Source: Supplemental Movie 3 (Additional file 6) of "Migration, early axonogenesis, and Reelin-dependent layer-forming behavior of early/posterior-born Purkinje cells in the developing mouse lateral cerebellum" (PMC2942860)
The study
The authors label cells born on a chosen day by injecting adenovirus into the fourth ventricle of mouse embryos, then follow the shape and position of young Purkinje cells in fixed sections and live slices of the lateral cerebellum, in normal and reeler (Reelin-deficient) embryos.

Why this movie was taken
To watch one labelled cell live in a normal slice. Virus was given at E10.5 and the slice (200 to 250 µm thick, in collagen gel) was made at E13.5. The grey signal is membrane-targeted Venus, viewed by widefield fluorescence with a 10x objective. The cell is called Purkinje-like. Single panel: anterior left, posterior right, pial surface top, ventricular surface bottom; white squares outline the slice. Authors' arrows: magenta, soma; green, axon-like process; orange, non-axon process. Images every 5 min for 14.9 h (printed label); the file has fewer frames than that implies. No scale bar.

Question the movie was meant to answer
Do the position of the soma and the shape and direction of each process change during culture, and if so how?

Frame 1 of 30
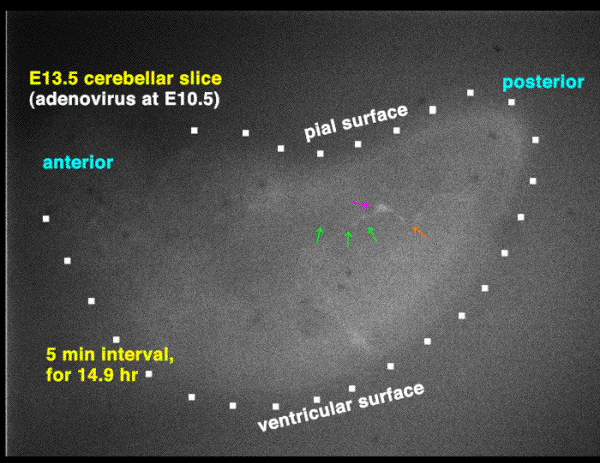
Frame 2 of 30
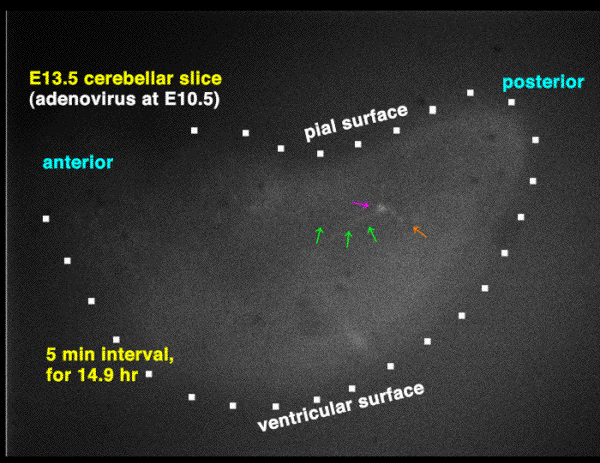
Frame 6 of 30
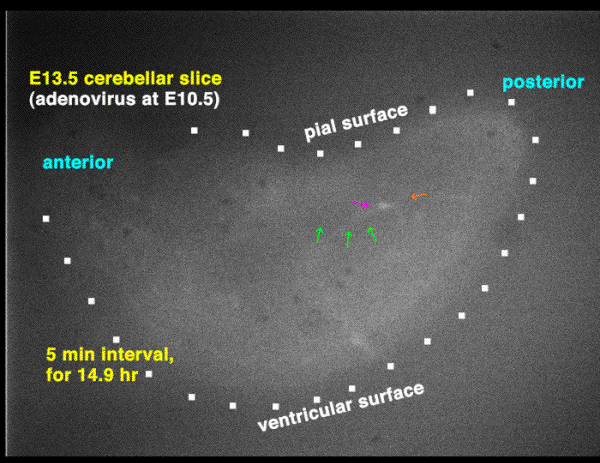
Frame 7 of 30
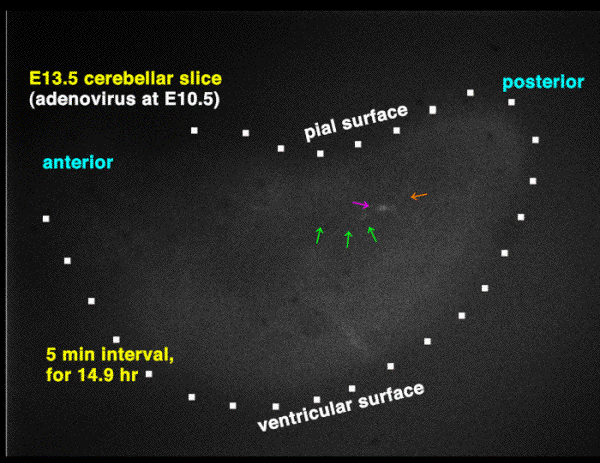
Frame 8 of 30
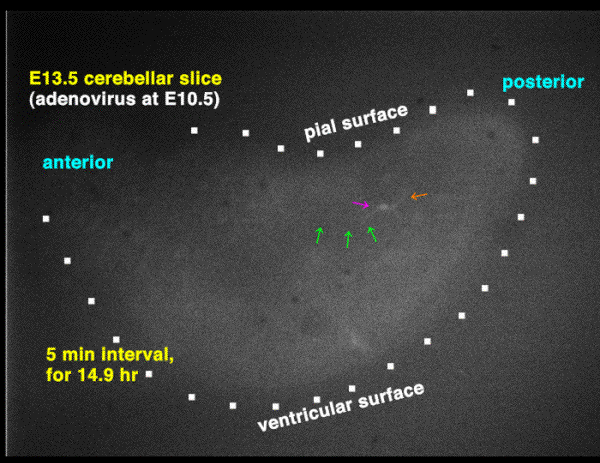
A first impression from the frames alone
The neuron redirects its non-axon process first, and the soma follows hours later along the new course. The non-axon process points toward the ventricle in frames 1 and 2. By frames 9 to 11 it runs nearly parallel to the pia and bends toward it, while the soma stays in place (seen in the frames shown). According to the summary, the soma then moves posteriorly by about two soma widths, mostly in frames 17 to 23, along the new process; I rely on that record because these frames are not in the sheets. The order suggests that process direction sets the travel direction and that a neuron at this depth can be re-polarised before it migrates. It is known from cortex that multipolar neurons stabilise a leading process before moving. That Purkinje cells share the mechanism is inference, and one cell cannot show how common it is.

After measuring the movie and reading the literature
Young neuron re-aims its process, then follows
In one filmed cell, a young Purkinje-like neuron lost a short process pointing inward, gained one pointing toward the brain surface, and about four hours later its cell body began to move that way, a sequence the authors had already drawn and timed.

The claim that process direction sets travel direction is untested: it needs cutting or blocking, many cells and reeler slices, and here there is one cell. What can be checked is order, and in that one cell (1 of 1) the order is as described.

Young Purkinje cells born early in the posterior cerebellum first travel tangentially, then turn toward the pia, leaving their axons beneath them. In this movie the posterior process first dips toward the ventricle. By frames 9-12 that signal has gone and a process rises obliquely toward the pia from the same short stalk. The cell body stays within about 3 px of its start until frame 17, or 18 after correction by the nearest tissue landmark. It then moves posteriorly along the stalk, and pialward from frame 23-26. The lag is 8-9 frames, about 4-4.5 h if frames are evenly spaced, and the total move is about 22 px.

Some measurements weaken this. The slice deforms: the nearest punctum moved 4-5 px posterior and 2-5 px ventricular, mostly late, and other landmarks moved differently. That is too small to explain the soma's path. The body sits about 2 px deeper in frames 13-16 before it moves. A focus change could affect when the new process is first seen. The averaged frames 7-9 look like a fork, suggesting replacement by a branch rather than a swing, but both arms fall below the background test, which barely detects even the visible early process. The new process is oblique, not nearly parallel to the pia as the first reader wrote.

Neither other movie (0 of 2) tests the idea: in one the soma follows an already aimed process, in the other the tip advances while the soma stays.

The source paper already has the finding. Abstract, Results and movie legend describe remodeling of non-axon processes coupled to switchback-like somal movement. Figure 11 shows this same cell: at 7.3 h the pial process is out and the soma unmoved, and panel D times old processes to about 4.3 h, a stationary soma to about 7.3 h, then stepwise movement to 15.2 h. Figures 2, 4, 5, 7, 8, 12 and supplementary figures S2 and S3 add no other live case of redirection. Process-first movement is also known in cortical neurons. The observation is real but already published; my lag estimate adds only a number.

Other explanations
1. Drift or local deformation: about 5% as the whole cause; punctum-corrected onset is still frame 18 and the cell changes shape.
2. Focus change reveals a pre-existing pial process: about 15%, for its first appearance only. For: 10x widefield, and the axon fades in the movie though Fig 11B shows it kept. Against: the branch brightens strongly and the soma enters it.
3. One process swings rather than being replaced: about 40%. The fork image favours replacement, but its arms are below null.
4. A shared cue (for example superficial Reelin) orients both process and soma: not separable here, about as likely as the causal reading.
5. Not a Purkinje cell: about 5-10%; not stained, but the authors found 45/47 labelled cells in this zone Lhx1/5 positive at E13.5 in fixed tissue.

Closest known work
PMC2942860 (opened): nearest. Same cell, same sequence, timed tracing in Fig 11D. Left as new: only my numerical lag and drift check, which add no biology.
PMC4231986 (opened, passages): cortical multipolar neurons reorient Golgi and stabilise a pia-directed leading process before radial migration, axon trailing; other cell type.
PMC11412908 (opened, passages): cites interneurons that extend protrusions toward the cortical plate and retract tangential ones; other cell type.
PMC7642122 (opened, passages): interneuron leading-process branching, then movement in the selected direction.
PMC11790904 (opened, passages): extension sets route, soma follows, in olfactory interneurons.
PMC3466444 (opened, passages): Reelin-Dab1 orientation of layer 6 neurons; cites this paper.

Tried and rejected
First drift check discarded because fixed overlays sat in the boxes. Low-texture patch correlations partly discarded: one failed its injected-shift control, another hit the search limit. Authors' arrows not used for this cell's positions. Fork coexistence test negative and insensitive. Earlier lag estimate of 4-6 h narrowed to about 4-4.5 h by the onset test.

